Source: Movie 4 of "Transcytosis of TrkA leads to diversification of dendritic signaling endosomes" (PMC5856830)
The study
The authors culture sympathetic neurons from the superior cervical ganglia of newborn TrkA-FLAG knock-in mice in microfluidic chambers that separate axons from cell bodies and dendrites. They follow the NGF receptor TrkA after it is taken up at axon tips and carried to the soma and dendrites in endosomes.

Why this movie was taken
It is part of the live imaging of these endosomes in dendrites. After overnight NGF deprivation, NGF and a Cy3-coupled anti-FLAG antibody were given only to the distal axons for 30 minutes, then washed off. White spots are the Cy3 signal, marking TrkA that came from the axon; background specks may also be present. There is no marker for the dendrite outline. Single panel, confocal, 1 frame per second; the printed clock runs from 1 s to 4 min 59 s. Scale bar 5 µm. The small colour bar under 'Time' is part of the clock overlay. An arrow in the first frame marks a signal to follow.

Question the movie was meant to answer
How do axon-derived TrkA endosomes in a dendrite behave over several minutes, in position, number and contact with one another?

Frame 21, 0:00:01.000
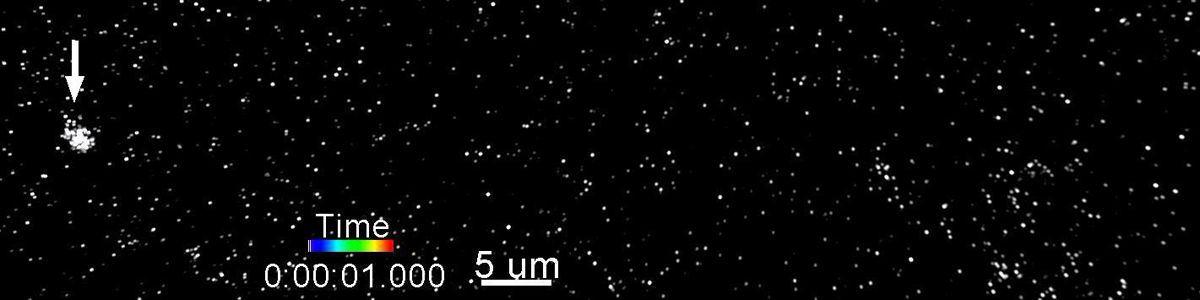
Sympathetic neurons survive and build synapses by listening to NGF secreted from their targets. NGF binds TrkA at the axon tip, the receptor-ligand pair is internalized, and dynein carries the resulting signaling endosomes along axonal microtubules to the soma. Other work shows that some of these endosomes continue into dendrites, where TrkA signaling supports the assembly of postsynaptic sites. Dendritic microtubules have mixed polarity, so an endosome there could be driven either way by dynein or kinesins, or be held in place.

Because only distal axons received NGF and Cy3-anti-FLAG, Cy3-labelled TrkA in a dendrite should have come up the axon. The movie tests whether such endosomes move, stay put, meet or separate.

At the start, the arrowed TrkA accumulation is the one convincing structure, a dense patch about 2 µm across with a few looser spots along one edge. That is larger than a typical single endosome, so it probably holds several close together, though one large endosome could also look this way; its grainy texture does not count them. Isolated specks scattered across the field are probably mostly detector noise or background. Looser groupings far along the field could be dim endosomes, but one frame cannot tell, nor show whether the arrowed cargo is moving.

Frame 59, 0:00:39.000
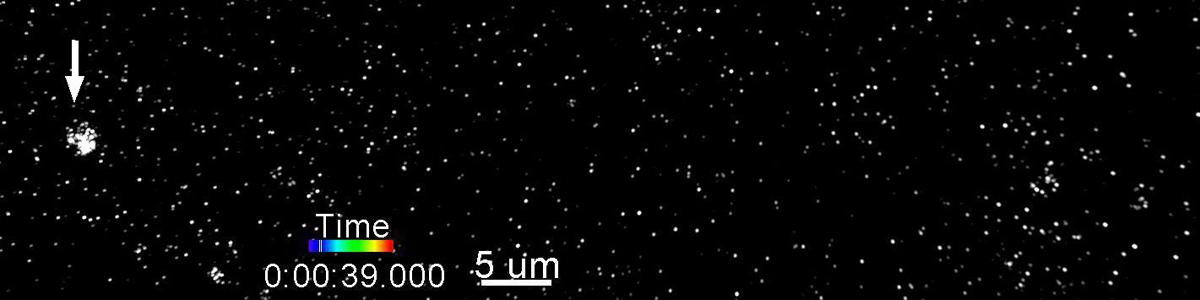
The arrowed TrkA cargo stays nearly in place, while a fainter group nearby travels slowly. The arrowed accumulation ends only about 0.3-0.4 µm from its start, still compact, with no resolved endosome leaving or joining. A stall of this kind fits tethering, crowding or balanced opposing motors, but the movie cannot separate these, and slight drift could explain so small a shift.

The fainter group, on the arrowed side of the field near its lower border, persists and moves about 2 µm, mostly after the first several seconds. That averages about 0.06 µm/s, well below typical sustained motor runs, so short runs with pauses or local confinement are plausible. The unequal displacements argue against drift alone.

At the far end, one loose grouping keeps reappearing and wanders within about 1 µm. Its persistence makes dim, axon-derived TrkA endosomes more likely there than random noise, but its changing grains do not establish fusion or splitting.

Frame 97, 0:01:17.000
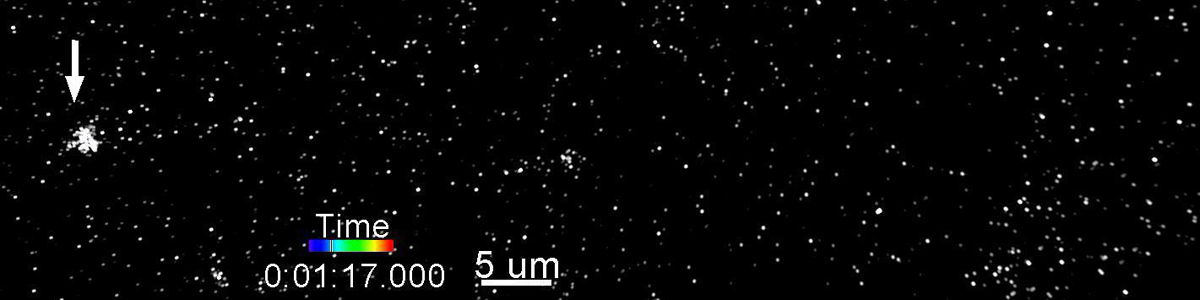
The dendrite keeps its main axon-derived TrkA cargo parked: over these 38 s the arrowed accumulation stays within a few tenths of a micrometre. Its outline shifts between rounder and more ragged, but no endosome resolvably leaves or joins. Having now held for over a minute, it looks more like retained cargo than a brief pause between motor runs, though what holds it is not visible.

A second TrkA cargo meanwhile travels through mid-field. From 0:54 it emerges beside the scale-bar label and creeps toward the upper border at roughly 0.25 µm/s until 1:07, jumps about 3 µm by about 1:10, then holds its place through 1:17. Its path runs across the field, almost at right angles to it, so it probably follows another neurite. Short motor runs, one longer run and a pause would give this pattern.

The fainter group near the lower border now only jitters within about 1 µm, probably paused or confined. At the far end, the grouping that had held one place stays until about 0:43 and is then abruptly lost, through departure or defocus; another group nearer the lower border remains faintly visible.

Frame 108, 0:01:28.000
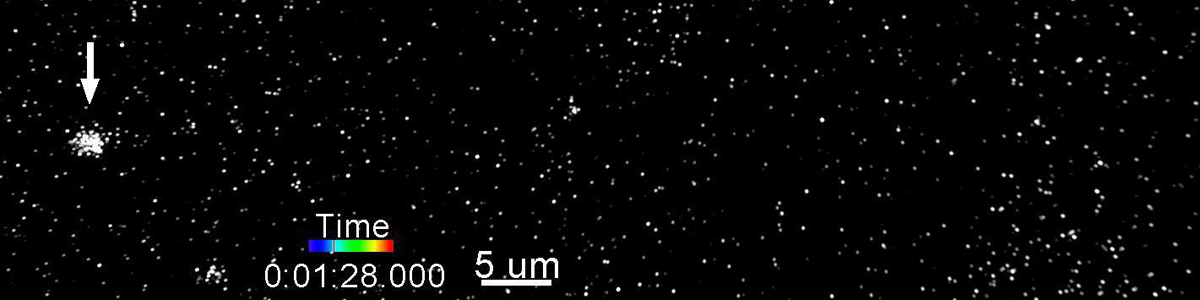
The mid-field TrkA cargo continues its stop-and-go travel toward the upper border. It stays near its pause site until about 1:25, then within 1-2 s a similar small group lies about 3 µm farther on, where it is still found at 1:28. A single endosome making that step would average roughly 1.5-3 µm/s, plausible for a fast motor-driven run after a pause. However, faint signal occupied both sites at 1:22-1:23, so two endosomes fading in and out of focus, or a split, remain possible.

Meanwhile the arrowed accumulation stays parked within about 0.4 µm (the arrow itself was repositioned), with edge changes no larger than flicker and no resolved exchange of endosomes. The group near the lower border also remains confined. TrkA cargoes in this field therefore probably differ in mobility, with tethering or motor engagement varying locally.

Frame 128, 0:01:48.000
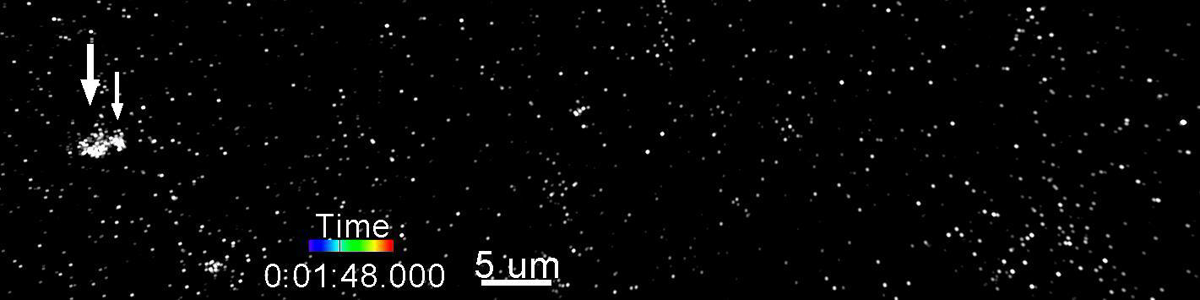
The long-parked TrkA accumulation now resolves into two unequal parts, the first clear change in its organization. It is one connected mass through 1:47. By 1:48 a smaller, dense lobe, marked by a second arrow, lies about 1.6 µm from the main mass along the row of cargo, with Cy3 signal still between them.

The simplest reading is that one endosome is being pulled out of a cluster by a newly engaged motor, since the lobe emerges within about a second. That supports the idea that the patch holds several endosomes, though fission of one large compartment would look similar. A dim endosome arriving is also possible: sparse signal appears about 4 µm away on that side around 1:38, but forms no traceable path inward.

The mid-field cargo pauses until about 1:37, then slips back by about 3 µm by 1:43 and recovers most of that distance by 1:48. Such a reversal fits opposing motors or antiparallel microtubules. The lower-border group remains confined.

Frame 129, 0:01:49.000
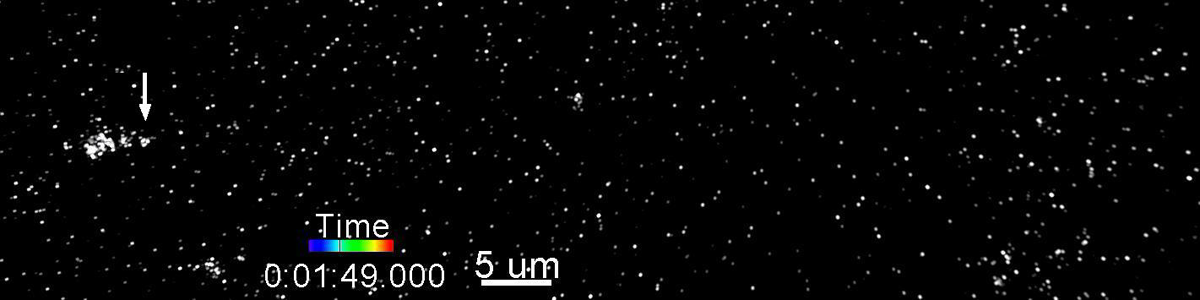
A TrkA endosome now appears to break away from the parked accumulation and move along the dendrite. The dense lobe that sat against the main mass at 1:48 is gone from that spot, and a small arrowed patch lies about 2 µm farther out, roughly 3.4 µm from the main mass, with dark gaps between. If this is the same cargo, it covered nearly 2 µm in one second, a speed that fits a fast microtubule motor run rather than diffusion. This favours departure over the arrival I considered earlier, though a brief touch and retreat is possible.

A second small patch remains midway. It could be part of the lobe that lagged behind, which would mean the lobe held two endosomes or split, or another endosome following. One frame cannot decide.

The main mass keeps its position and most of its Cy3 signal, so release is selective: neighbouring endosomes probably differ in motor engagement or tethering. Without a soma marker, the direction of travel and the motor stay unknown.

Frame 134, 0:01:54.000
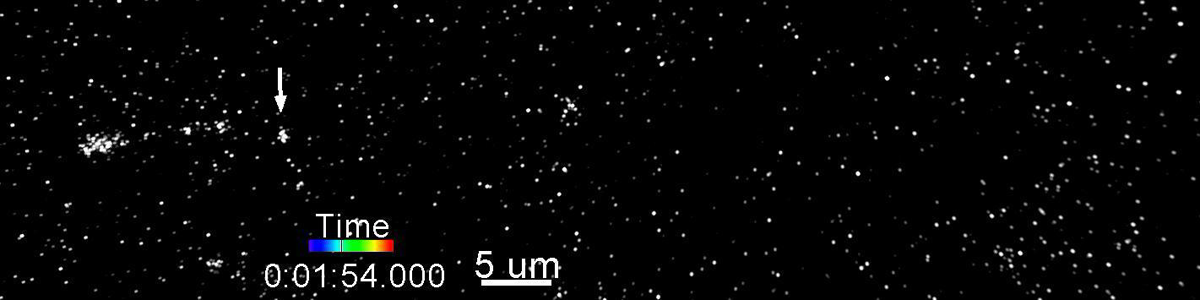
A TrkA endosome is now making a sustained run away from the parked accumulation, the clearest motor-driven transport so far. The arrowed patch travels outward in every second and covers nearly 10 µm in 5 s, ending about 13 µm from the main mass. Its average of roughly 2 µm/s and lack of reversals fit a processive run along microtubules and rule out diffusion.

The travelling cargo probably contains more than one endosome. It stretches along its path at 1:52, and by 1:53 one patch leads while another lags about 3 µm behind, near the former site. Two adjacent endosomes separating, or fission of one compartment, would look alike. Farther back, another faint patch appears to follow from 1:51, more slowly and less certainly. This favours several cargoes using the same route with unequal motor engagement.

The main mass stays parked, and the mid-field and lower-border groups remain local, so mobilization is selective, not a dendrite-wide switch.

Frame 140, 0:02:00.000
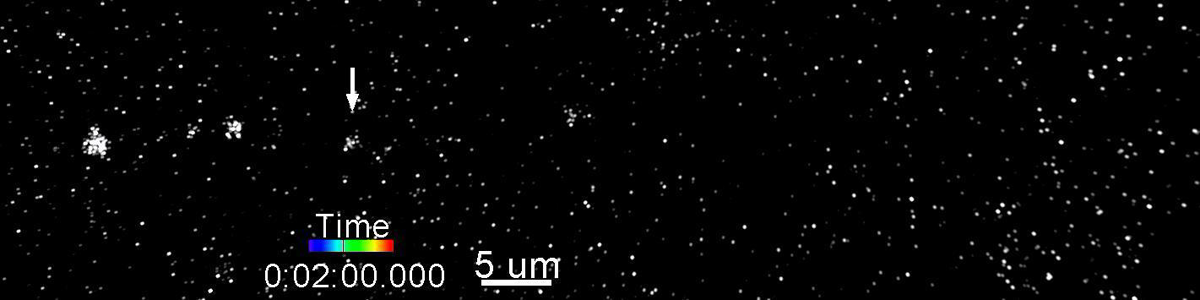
The leading TrkA endosome travels in a stop-and-go pattern. It stays within about 0.5 µm from 1:54 to 1:58, then restarts in the same direction, covering about 1 µm by 1:59 and a further 3.5 µm by 2:00, which leaves it about 18 µm from the parked mass. Its motor probably disengaged or met an obstacle, then re-engaged on a similarly oriented microtubule; a brief tether would look the same.

The lagging patch also halts, about 9-10 µm from the mass. A third cargo sits about 4 µm out from 1:55 to 1:57, then advances at 1.5-2 µm/s toward that halted patch, coming within about 2 µm at 1:59. By 2:00 it has slipped back slightly and still resolves as a separate patch about 3 µm short, so this is a close approach without a resolved join. The halted patch is denser at 2:00, probably through flicker or a small focus shift.

The parked mass, mid-field and lower-border cargoes stay local, so stopping and starting is probably controlled at individual endosomes.

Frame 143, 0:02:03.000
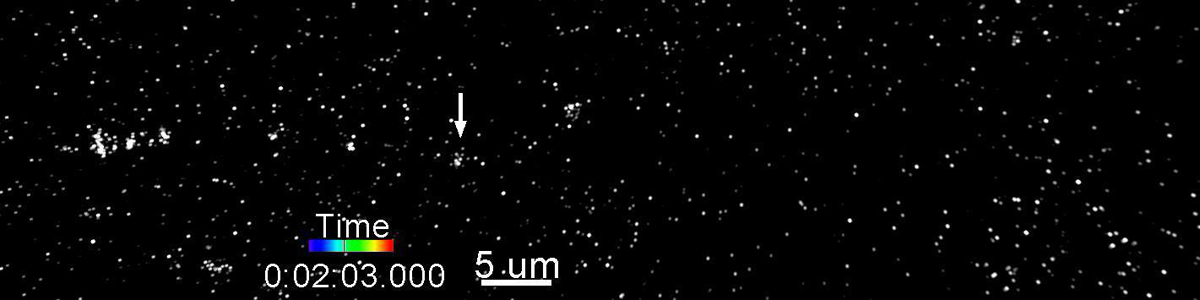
The leading TrkA endosome keeps running outward while the long-parked accumulation begins to loosen. The arrowed patch covers about 3 µm, then 4 µm, then only 1 µm in successive seconds, ending roughly 25 µm from the mass. Averaging about 2.5 µm/s, this fits a processive motor run that slows at the end. The mid-field cargo, still parked, lies about 8 µm ahead, so they have not met.

The halted lagging patch creeps outward again, to about 12 µm from the mass, though it dims. The third cargo turns back, from about 6.5 to 4.6 µm from the mass in successive frames. Opposite travel along one route would fit mixed-polarity microtubules or a motor switch.

By 2:03 the mass has thinned and a separate lobe sits about 2 µm from it. This is most simply a second endosome leaving, since the third cargo is still resolved farther out, though identities cannot be fixed at this frame rate.

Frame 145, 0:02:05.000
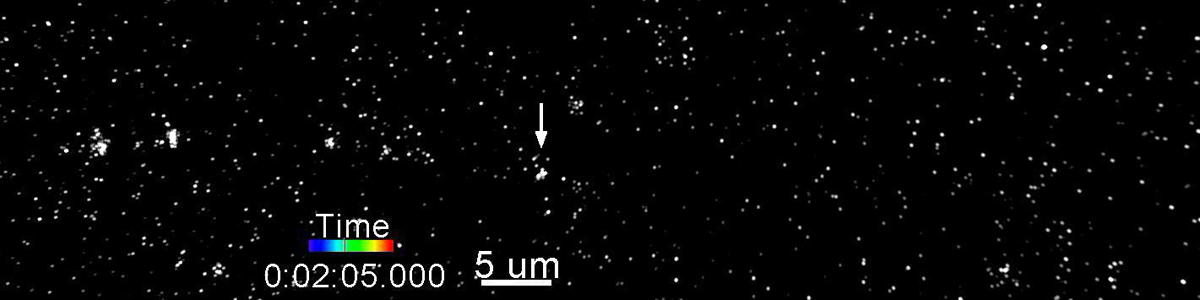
The leading TrkA endosome has resumed fast outward transport after a brief slowdown. It covers only about 1.2 µm in the first second and nearly 5 µm in the next, ending about 31 µm from the parked mass. Changing motor engagement could produce this, as could a local obstacle. It is now about 5 µm from the stationary mid-field cargo but off to its side, so they have not met.

Two trailing cargoes also advance, one from roughly 12 to 16.5 µm from the mass and the other from about 18 to 20.5 µm, the second more diffuse. Several endosomes therefore seem to use this route in the same direction at different speeds.

Near the mass, the lobe at 2 µm disappears while the cargo about 5 µm out becomes denser. The lobe probably moved outward and caught up with it, or replaced it as it left, since faint signal appears about 8 µm out at 2:04; fusion is not shown. The main mass remains, but with only about half the Cy3 signal it had before the first release, so the cluster has been substantially depleted.

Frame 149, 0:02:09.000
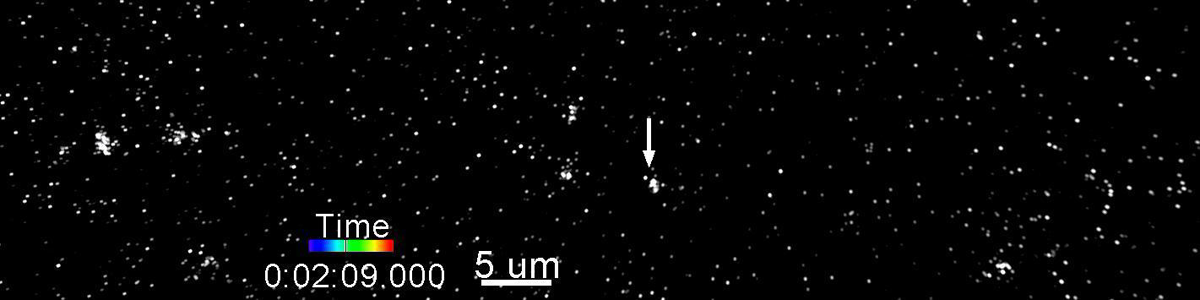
The leading TrkA endosome completes another outward run and then pauses. It covers about 8 µm between 2:05 and 2:08, with no reversals, and barely moves in the last second, roughly 40 µm from the parked mass. At 2:06 it draws level with the mid-field cargo but stays nearly 5 µm to its side, with no contact. That gap is wide for one thin dendrite, so the mid-field cargo probably sits in a neighbouring branch or neurite.

Behind it, two trailing cargoes are still discernible at 2:06, but only one clear patch remains from 2:07. They may have come together, or one may have dimmed or left focus, so fusion is unproven. The remaining patch advances over 5 µm by 2:08, then slows, closing to about 6 µm behind the leader. Both slowing at different places fits independent motor control better than a shared obstacle.

The cargo about 5 µm from the mass now holds there, while the mass itself stays compact and parked. A small separate patch also holds about 2.5-3 µm from the mass on its opposite side, so not every endosome that leaves the cluster takes the outward route.

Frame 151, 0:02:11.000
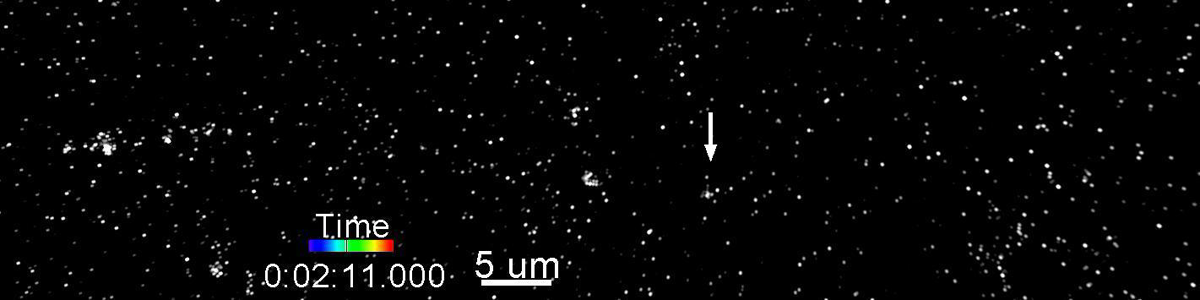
The leading TrkA endosome restarts after its one-second pause and then slows again: it covers about 3 µm by 2:10 but only about 1 µm by 2:11, ending near 43 µm from the parked mass. Its Cy3 signal becomes weaker and looser, which could be a shift in focus as easily as loss of cargo. The trailing patch stays compact and creeps the same way at a steady 0.8 µm/s, so the gap widens to about 8 µm. Such slow progress probably reflects unresolved short runs and pauses, or motor drag from tethers or opposing motors.

Near the mass, the cargo that had held about 5 µm out spreads into patches at roughly 4.5, 6 and 8.5 µm by 2:10, which remain as looser, fainter signal at 2:11. It was probably a group of endosomes now separating, with one moving outward, though fission is possible. The main mass stays in place, as do the mid-field and lower-border cargoes.

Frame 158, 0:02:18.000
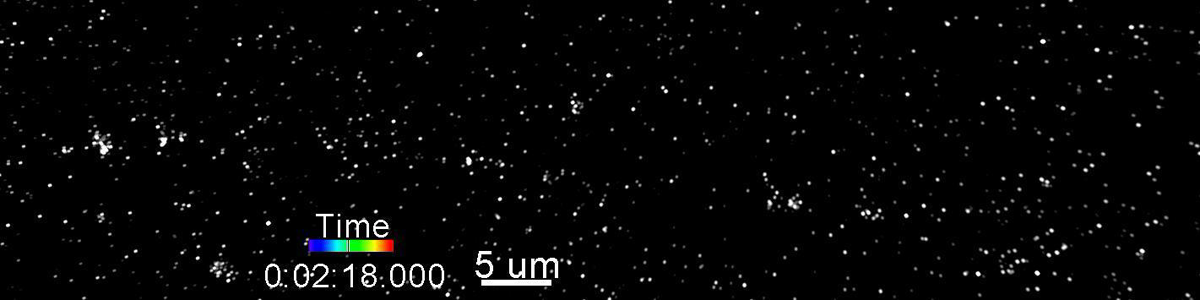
The TrkA endosomes farthest along the route make another outward run, then pause in two places. The trailing cargo accelerates from its creep to about 4 µm/s around 2:13, but has stopped by 2:16, roughly 48 µm from the parked mass, and stays there to 2:18. The leader is lost at 2:13, so its identity is less secure, but a faint patch about 6 µm ahead at 2:16 and 2:18 is probably the same cargo.

The trailing cargo probably contains at least two endosomes. It resolves into patches about 2 µm apart at 2:12, appears as one dense patch at 2:13, and is double again at 2:15 and 2:18. That fits close contact and re-separation rather than lasting fusion, although a missed or dim endosome would look similar.

Nearer the mass, more cargo appears to set off: one patch moves from about 11 to 15 µm out between 2:15 and 2:17, while a denser one reaches 26 µm by 2:18. Cargo also remains about 4-5 µm out, and the mass stays parked, so release is still partial.

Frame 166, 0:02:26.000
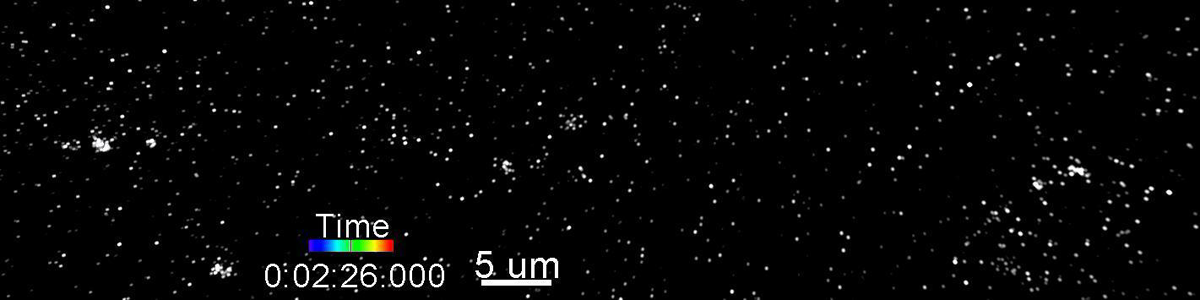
Two TrkA endosome cargoes continue outward along the same route and repeatedly close and reopen their gap. From 2:18 to 2:19 the trailing cargo runs about 4-5 µm, coming within about 2 µm of the leader. At 2:20 a single cluster of signal about 56 µm from the parked mass replaces them, and by 2:21 two patches about 2 µm apart are seen again. So they touch, or lie closer than can be resolved, for about a second and then separate, which argues against lasting fusion; they could have swapped order. By 2:22 the front cargo has advanced to about 63 µm while the rear one waits near 57 µm. The rear one restarts after 2:23 and at 2:26 lies about 3 µm behind, at 67 versus nearly 70 µm. Both follow the same bend, supporting a shared dendrite with independently controlled motors.

Farther back, a cargo visible near 19 µm at 2:19 probably runs to 25 µm by 2:21, pauses, then reaches 29 µm. Its link to the earlier 26 µm patch is uncertain. The mass and its neighbour about 4 µm out remain, as do the mid-field and lower-border groups.

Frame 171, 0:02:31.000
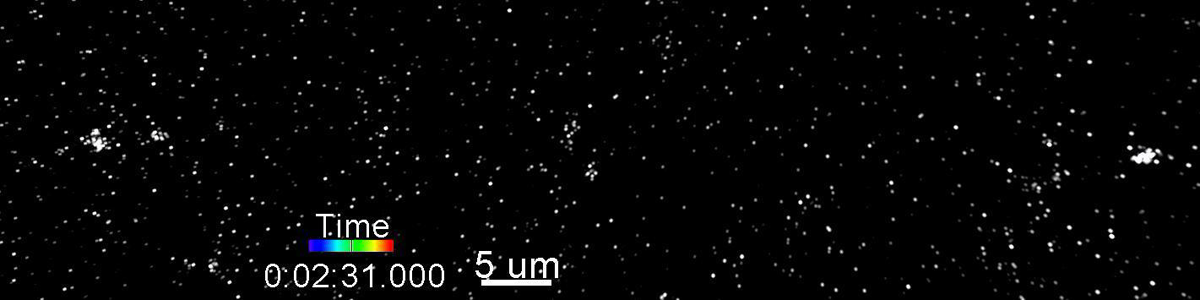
The two TrkA endosome cargoes at the far end now appear to come together and then nearly stop. At 2:27 both have advanced about 2.5 µm and still resolve as two, roughly 3 µm apart. By 2:28 the front patch has become dense and only loose signal remains behind it, and from 2:29 a single compact accumulation persists. The rear cargo probably caught up in a short motor run, making this the longest close contact between them so far. The patch stays extended, nearly 2 µm long by 2:31, so clustering fits at least as well as membrane fusion, and dimming of the rear cargo remains possible. The joint cargo then creeps only about 2 µm in 3 s, slowing to a stop near 75 µm from the parked mass, perhaps because it met a tether or crowded site.

Farther back, the 29 µm cargo advances about 2 µm, lingers for about 3 s, then jumps to roughly 35 µm, passing the mid-field cargo about 3 µm to its side. The mass and its close neighbour remain.

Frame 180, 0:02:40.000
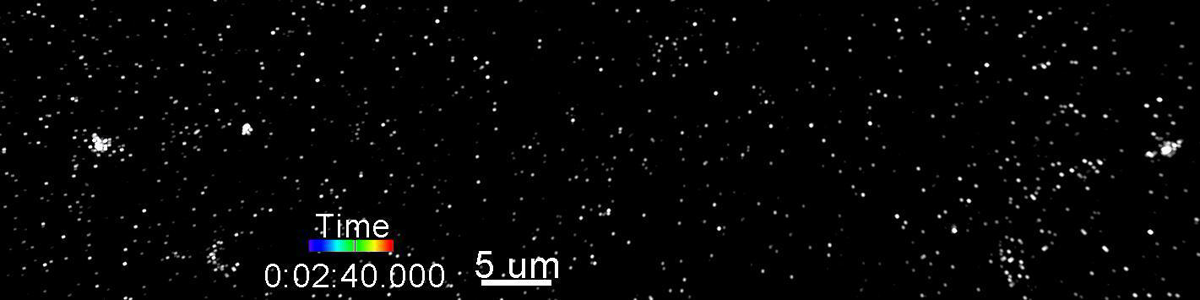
The TrkA endosome that had been holding next to the parked mass now sets off along the route already taken by others. It creeps from about 4.3 to 5.4 µm out by 2:35, then runs to nearly 12 µm by 2:39. By 2:40 it has slipped back about 1 µm, a small reversal that would fit competing motors or recoil after a motor detaches. The mass keeps its place.

Farther along, the cargo last seen 35 µm out runs on without reversal to about 58 µm by 2:37, averaging near 4 µm/s; afterwards it slows and becomes faint. The joint cargo ahead stays parked until about 2:39, then moves roughly 1 µm outward. It has stayed together for about 10 s, favouring stable clustering over a passing contact, though a small lobe trailing it at 2:40 may be a separating endosome. Weaker patches lie 5-7 µm behind it from 2:32, at 69-71 µm, so other cargo may have been left behind or stopped there.

The mid-field cargo keeps its position but dims from about 2:39, more likely through focus than departure. The far-end group near the lower border, faintly present since the start, still holds its place, so it is probably real cargo.

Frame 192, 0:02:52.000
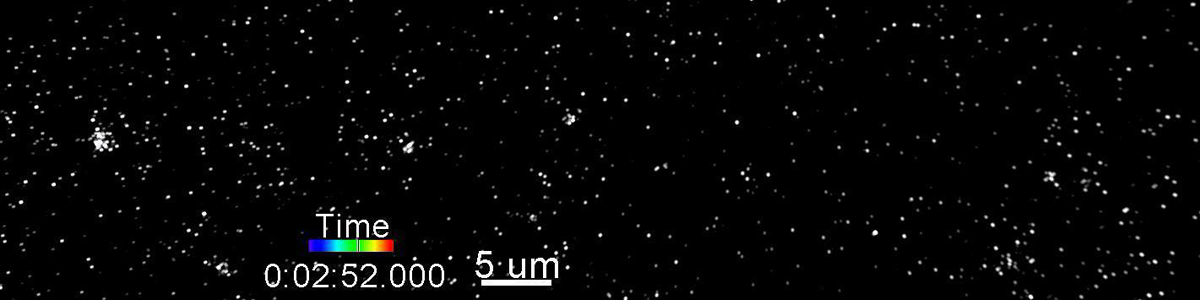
The TrkA endosome that left the parked mass keeps going, but by a slower mode than its predecessors. It advances from about 10.5 to 22 µm out at roughly 1 µm/s, nearly stalling until 2:44 and then progressing unevenly. Short runs separated by unresolved pauses would explain this, and the earlier 1 µm slip did not become a reversal. The mass stays put.

At the far end, the joint cargo holds near 77 µm, loosening at 2:42, stretching at 2:46 and becoming compact again at 2:48. The trailing lobe therefore did not clearly separate, which favours endosomes held together. The cargo is gone by 2:49-2:50, having probably run past the nearby field edge, though focus loss is possible.

The runner that faded after 58 µm probably reappears near 64 µm by 2:42, 66 µm at 2:43 and 68-69 µm from 2:44, where it stays to 2:52. Weaker signal already lay at that site, so two cargoes may share it and their identities are not secure. The mid-field cargo brightens again at its old place, so it had not departed.

